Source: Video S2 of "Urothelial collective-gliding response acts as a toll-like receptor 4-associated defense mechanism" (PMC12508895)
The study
The authors image the bladder lining of living, anaesthetised female mice by two-photon microscopy. They put bladder cancer cells, bacteria or other substances into the bladder and study how the urothelial cells behave, with and without inhibitors.

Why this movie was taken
It is the control for bladders given MB49 bladder cancer cells. This bladder was treated with poly-L-lysine alone (the pretreatment used before tumour cells are instilled), with no tumour cells, and imaged 3 days later. The mouse expresses EKAREV-NLS, a nuclear FRET biosensor for ERK; here it serves to show cell nuclei (cyan), and the colour is not an ERK activity scale. Single panel, at the basal cell layer of the urothelium. The paper notes that elongated endothelial nuclei of the capillaries beneath can also appear in cyan in such planes. One frame every 5 min; the printed clock (h:min) runs from 00:00 to 01:55. Scale bar 100 µm.

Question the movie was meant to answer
What do urothelial cells at the basal layer do over about 2 h in a bladder that received no tumour cells, and do they change position?

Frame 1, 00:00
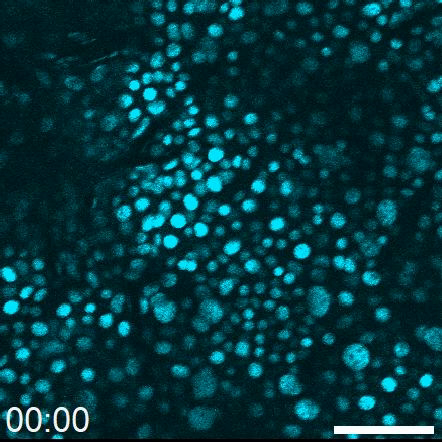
The bladder urothelium is a layered barrier: small basal cells sit on the basement membrane, intermediate cells lie above them, and very large, often polyploid umbrella cells seal the surface against urine. In healthy adult mice this lining is known to turn over very slowly, with basal and intermediate cells held in place by junctions and matrix adhesion until injury or infection calls on them to divide or move. Here the EKAREV-NLS biosensor marks each cell by its nucleus, so a cell's displacement can be followed but its borders and protrusions cannot.

The basal cells form a crowded population of round to oval nuclei, mostly about 8–15 µm across. Scattered among them are nuclei of 20–25 µm, probably of intermediate or umbrella cells, which suggests that the folded wall brings several layers into one optical plane. A few thin, elongated nuclei beside the dim region probably belong to capillary endothelium or other stroma beneath the epithelium.

Three days after poly-L-lysine, which can itself disturb the surface, the sheet shows no obvious gap in the well-sampled areas. The movie now tests whether these cells hold their positions without tumour cells; one frame cannot show that.

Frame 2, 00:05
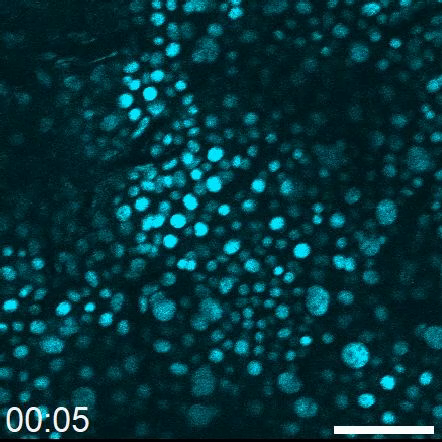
The urothelial cells hold their places over these five minutes. In the central epithelium, neighbouring nuclei keep the same arrangement, down to touching pairs and the small nuclei packed between larger ones, and no cell visibly passes another. Firm attachment to neighbours and matrix would explain this, although nuclei alone cannot show those contacts, and five minutes is too short to exclude slow migration.

What changes is mostly the depth at which the wall is sampled. Toward the lower left, many small nuclei fade together while a few large ones, probably of intermediate or umbrella cells, become clearer, and the local group shifts by only about 2 µm as a unit. Such shared changes fit a soft, folded wall flexing slightly, perhaps through filling, detrusor tone or breathing. The nuclei that brighten or dim are therefore better read as entering or leaving the optical plane than as dividing, dying or changing ERK activity.

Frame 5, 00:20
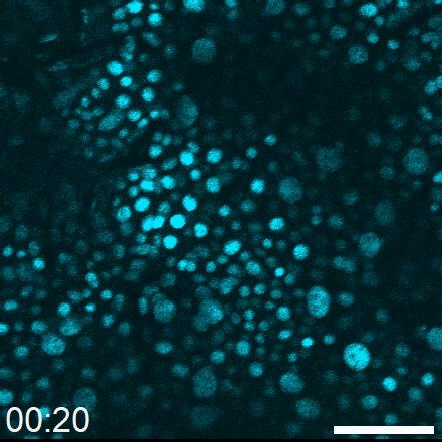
The basal cells of the central epithelium still hold their positions after 20 minutes: the brighter nuclei and the touching pair beside them keep their spacing to within about 1–2 µm, and none visibly changes neighbours. That fits cells anchored to each other and to the matrix, without yet excluding very slow migration.

The wall flexes more strongly than before, mostly between 00:15 and 00:20. At the fold toward the upper left, a row of small nuclei disappears and a single large, dim nucleus, probably of an umbrella or intermediate cell, takes its place, while other small nuclei appear on the fold's opposite side. Several recognisable nuclei there stay within a few micrometres and merely dim, so the plane probably now cuts the fold differently. Another nucleus, about 25 µm wide, replaces a smaller one beside the central group; nuclear growth or layer-to-layer migration that fast is unlikely. I see no clear division or cell loss.

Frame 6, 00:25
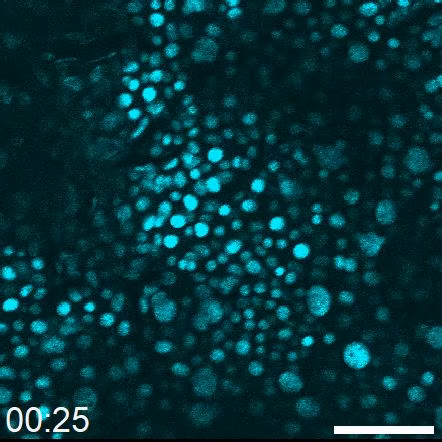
The basal cells stay in place while the wall flexes back: in the central epithelium, the brightest nuclei keep their spacing, mostly to within about 1 µm, and none visibly passes a neighbour. This again fits a sheet whose cells are held together and to their matrix.

At the upper-left fold, the change of 00:15–00:20 largely reverses. The large, dim nucleus gives way to small nuclei, while the small nuclei on the fold's other side give way to dim tissue with thin, elongated profiles, probably stroma or capillary. Beside the central group, the 25 µm nucleus shrinks to a faint remnant, and large nuclei in the lower left dim as small ones sharpen. Together these changes suggest the plane now cuts nearer the stroma. Such a rapid return supports wall flexing, perhaps from detrusor tone or filling, over migration between layers.

The lower right does not come back: several small, bright nuclei there keep fading in place, so that part of the wall probably tilts separately from the rest. Nuclei that fade out cannot be followed further. I see no clear division or cell loss.

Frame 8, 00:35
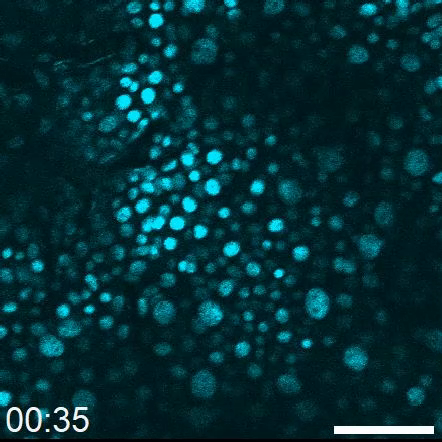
The basal cells keep their positions while the wall flexes again. From 00:25 to 00:30 the central epithelium hardly changes; then, by 00:35, the central nuclei shift together by about 2 µm. Their mutual spacing still holds, mostly to within about 1 µm, so the tissue carries its cells along rather than the cells migrating through it.

The wall now seems to lie so that the plane cuts nearer the lumen in much of the field, partly undoing the change at 00:25. In the lower left, large nuclei, probably of intermediate or umbrella cells, sharpen as small neighbours fade, and a nucleus of about 23 µm beside the central group becomes clear again. At the epithelium's stromal edge, basal nuclei already faintly present brighten in place, so they need not have moved in. In the lower right, small nuclei and a bright one of about 25 µm dim together. One shared shift toward the lumen could leave all of them behind on the stromal side, without a separate local tilt or any cell loss. The touching pair stays together, and I see no clear division.

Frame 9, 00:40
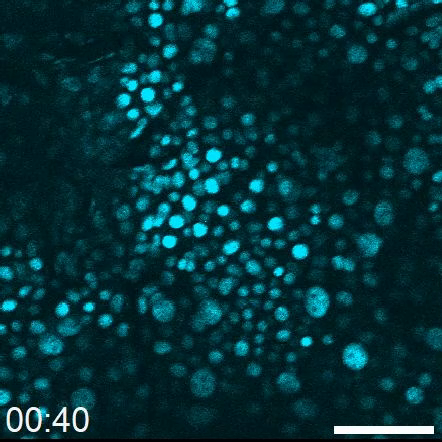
The basal cells hold their arrangement while the wall flexes back toward a cut nearer the stroma. The brightest central nuclei shift together by about 1.5–2 µm, yet their spacing stays within about 1 µm and the touching pair remains together. This again fits attached cells being carried by the tissue, not crawling through it.

At the epithelium's stromal edge, the nuclei that brightened by 00:35 now dim largely in place, probably because the plane has slipped past them toward the stroma. Farther into the epithelium, many small nuclei sharpen between the bright ones, while two large nuclei nearby, probably of intermediate or umbrella cells, fade or shrink to smaller profiles. That paired exchange fits a shift of the plane better than cells dying at one edge and dividing at the other. In the lower right, the 25 µm nucleus brightens again together with its small neighbours, so these cells were out of the plane at 00:35 rather than lost, and the same flex may have moved them all. I see no clear division figure, cell loss or neighbour exchange, although nuclei that fade cannot be followed.

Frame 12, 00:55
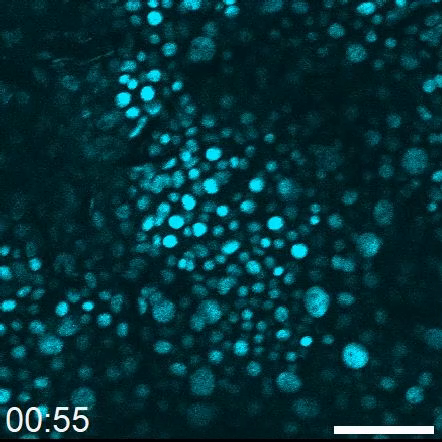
The basal cells still keep their places, now almost an hour into the recording. The bright central nuclei lie within about 1–1.5 µm of their 00:40 positions, and the touching pair is still together. Cells migrating individually through the layer would be expected to change their spacing, so this fits anchorage to neighbours and matrix, though it cannot rule out very slow movement.

The wall flexes one way and then back. By 00:45, large nuclei in the lower left, probably of intermediate or umbrella cells, fade as small ones sharpen, suggesting a cut nearer the stroma. By 00:50 the large nuclei are clear and several small ones dim; by 00:55 nearly the 00:40 pattern has returned. Recognisable nuclei reappear in the same arrangement, so these cells were probably out of the plane rather than lost or replaced. The rhythm fits changing detrusor tone or filling, neither measured here. I see no clear division, cell loss or neighbour exchange.

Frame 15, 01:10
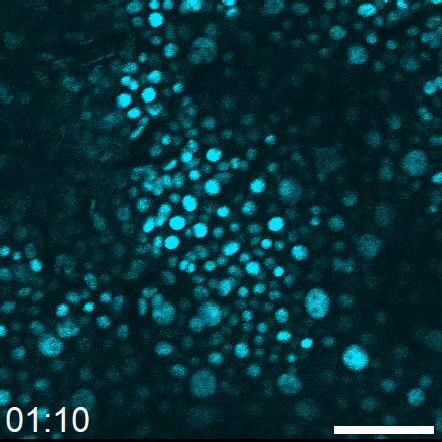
The basal and neighbouring urothelial cells keep their places past the first hour, while the wall carries them through another small flex. The bright central nuclei have drifted together by only about 1.5 µm since 00:55, with their spacing preserved and the touching pair intact. That favours anchored cells over cells crawling independently, though movement of a few micrometres per hour would still be hard to detect.

By 01:00 the plane probably cuts nearer the stroma below the central group: a large nucleus shrinks to a small remnant and more small nuclei sharpen around it. By 01:05–01:10 the large nucleus returns in place, and so does a bright smaller one that had faded, so neither cell was lost. From 01:05 to 01:10 another bright nucleus and several large ones to the right of the group dim almost in place. In the same minutes the lower-left large nuclei sharpen while small ones beside them fade, so the plane has probably moved back toward the lumen across much of the field. I see no clear division, cell loss or neighbour exchange.

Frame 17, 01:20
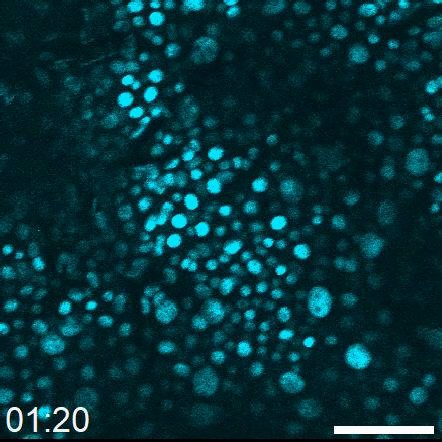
The urothelial cells ride along with the wall during these ten minutes and do not move through it. Nuclei in the central epithelium, the lower-left patch and the far right all shift the same way by about 2–3 µm, while central spacing holds to within about 1 µm and the touching pair stays together. Independently crawling cells would not be expected to share one direction, so slow wall or whole-organ drift is more likely.

Depth changes little in the centre. Beside the upper-left fold, a larger dim nucleus, probably of an intermediate or umbrella cell, replaces small profiles by 01:20, suggesting a slight local tilt that brings the plane nearer the lumen there.

The large oval nucleus to the right of the central group keeps a smooth outline and the same two dark spots it already showed at 00:55, probably nucleoli that exclude the biosensor. A stable outline and lasting spots are what an interphase cell should show, so this cell gives no sign of entering division. I see no clear division, cell loss or neighbour exchange elsewhere.

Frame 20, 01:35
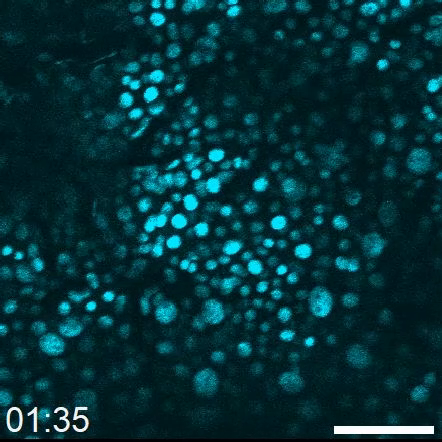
The basal cells stay in their neighbourhood while the wall tilts and perhaps stretches slightly. The brightest central nuclei remain within about 2 µm of their 01:20 positions, and the touching pair stays together. Nuclei farther right shift away by about 1–2 µm in a graded way, without overtaking one another. That fits a gently deforming sheet, perhaps from filling or relaxation, better than cells crawling individually, although a changing cut through sloping tissue could add to the shift.

The tilt shows in opposite changes of depth. By the upper-left fold, two large, dim nuclei give way to clusters of small ones by 01:30, suggesting a cut nearer the stroma there. In the lower left, two large nuclei, probably of intermediate or umbrella cells, brighten as small ones beside them fade, suggesting a cut nearer the lumen. In the lower right, a bright nucleus of about 25 µm holds steady until 01:25, then fades over ten minutes. It keeps its place and approximate width without visible condensation or fragmentation, and several nearby nuclei dim too, so it probably left the plane rather than died. I see no clear division or neighbour exchange.

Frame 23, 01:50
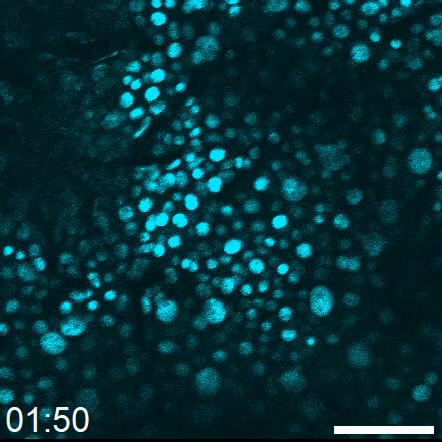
The basal cells still hold their arrangement almost two hours into this tumour-free recording. The bright central nuclei, the lower-left patch and the large nucleus at the far right all shift together by only about 1–2 µm. Central spacing is preserved and the touching pair stays together, so the tissue probably carries anchored cells along.

The wall makes another brief flex. At 01:40 a bright nucleus below the centre and a large nucleus beneath it dim together, and both return in place by 01:45–01:50, so neither cell was lost. A large nucleus right of the centre and two side by side in the lower left become clearer, while small nuclei beside the lower-left pair fade further. Together these suggest a cut nearer the lumen across much of the epithelium. Large nuclei farther right fade; they could be left on the stromal side by the same shift or lie on a separately tilting stretch of wall, and their brightness alone cannot say which.

Two small nuclei side by side near the lower centre look like possible daughters, but both were already present at 01:35. I see no clear division, cell loss or neighbour exchange.

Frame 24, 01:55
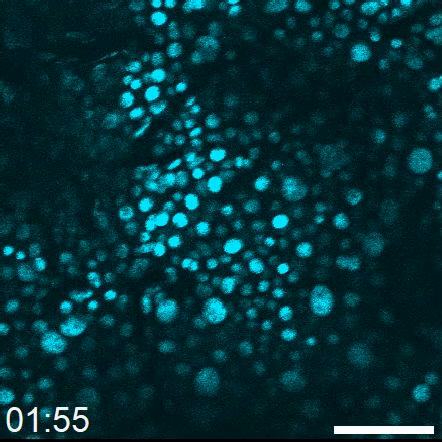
The basal cells end the recording in the arrangement they have kept for nearly two hours. Over these last five minutes the bright central nuclei move by less than about 1 µm, and the touching pair stays together.

Below the centre, one small nucleus fades while another, two places along, brightens, which could pass for a cell stepping sideways. Both were already present and stay where they were, with an unchanged nucleus between them, so each probably shifted slightly in depth as the wall flexed. A dim oval nucleus beside the touching pair now looks two-lobed. It has no condensed figure, so two overlapping nuclei seem likelier than a division, but one plane cannot settle it.

Across the movie, the nuclei I could follow show no clear neighbour exchange, division or death, and their shifts of a few micrometres are largely shared. This fits a resting urothelium anchored to its matrix and neighbours, and suggests that poly-L-lysine alone did not leave these cells visibly migrating at day 3. Very slow movement, protrusions and cells that left the plane remain untested, and this is one field in one bladder.

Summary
The urothelium works as a layered barrier. Basal cells are held by matrix and neighbours, intermediate cells lie above them, and large umbrella cells seal the surface. Three days after poly-L-lysine alone, the basal-plane cells kept their neighbourhoods from 00:00 to 01:55, probably through such anchorage, although the biosensor shows only their nuclei.

The soft wall moved more than its cells. It flexed noticeably at 00:15–00:25 and again around 00:35–00:50, so nuclei of different layers faded and returned, many in place. The central cells drifted together by about 2–3 µm until about 00:50–00:55, came back past their starting places by 01:20, and ended about 2–3 µm beyond them on the other side. Detrusor tone, filling or breathing could drive this; none was measured. Not every change reversed. Many small lower-right nuclei dimmed between 00:10 and 00:35, a large one there faded after 01:25, and two large lower-left nuclei brightened as small ones beside them faded. The plane therefore probably crept nearer the lumen across the lower part of the field. I saw no clear division, death or neighbour exchange.

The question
Urothelial cells that can be followed essentially stay where they are. Comparing 00:00, 00:55 and 01:55, the bright central nuclei end within about 4 µm of their starting places, less than half a typical nuclear spacing for most, and keep the same neighbours. Their relative positions change by up to about 3–4 µm, which gentle deformation or a changed cut could explain. One dim nucleus beside a touching pair appears to shift farther, but it changes shape and nearly vanishes in between, so its track is unreliable. In the paper's companion movie of a bladder given MB49 cells, urothelial nuclei followed in the same way move together by roughly 30–60 µm per hour, so migration of that kind would have been obvious here.

The movie answers clearly for these cells, but only partly for the whole layer. Nuclei that left the plane, especially in the lower right, cannot be tracked; layer identity is inferred; and slower movement or protrusions would be missed. One field from each condition shows a contrast but cannot establish a treatment effect.

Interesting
1. Nuclei range from about 8 to about 25 µm within one plane, and two of the large ones show dark spots, probably nucleoli, one from the first frame and one clearly from 00:55. This could reflect polyploid umbrella or intermediate cells brought into the plane by folding; large nuclei are known to mark umbrella cells in this kind of imaging (PMC5112504). Moderately sure. Test: z-stacks, DNA-content measurement and keratin markers for each layer.

2. The wall flexes in a partly shared way: nuclei at the stromal edge brighten as much of the epithelium dims, and the reverse, while the upper-left fold partly follows its own course. Its sideways drift also reverses between 00:55 and 01:20. Basal cells may be repeatedly strained yet stay attached. I am fairly sure of the flexing, unsure of its cause. Test: fast volumetric imaging with intravesical pressure recording, with and without a smooth-muscle relaxant, then relate strain to calibrated ERK FRET ratios.

3. Some nuclei form closely touching pairs, one pair persisting throughout the recording. They could be recent daughters, a binucleate cell or simply packed neighbours; I have low confidence in any of these. Test: a membrane reporter to show borders, EdU labelling and longer tracking.

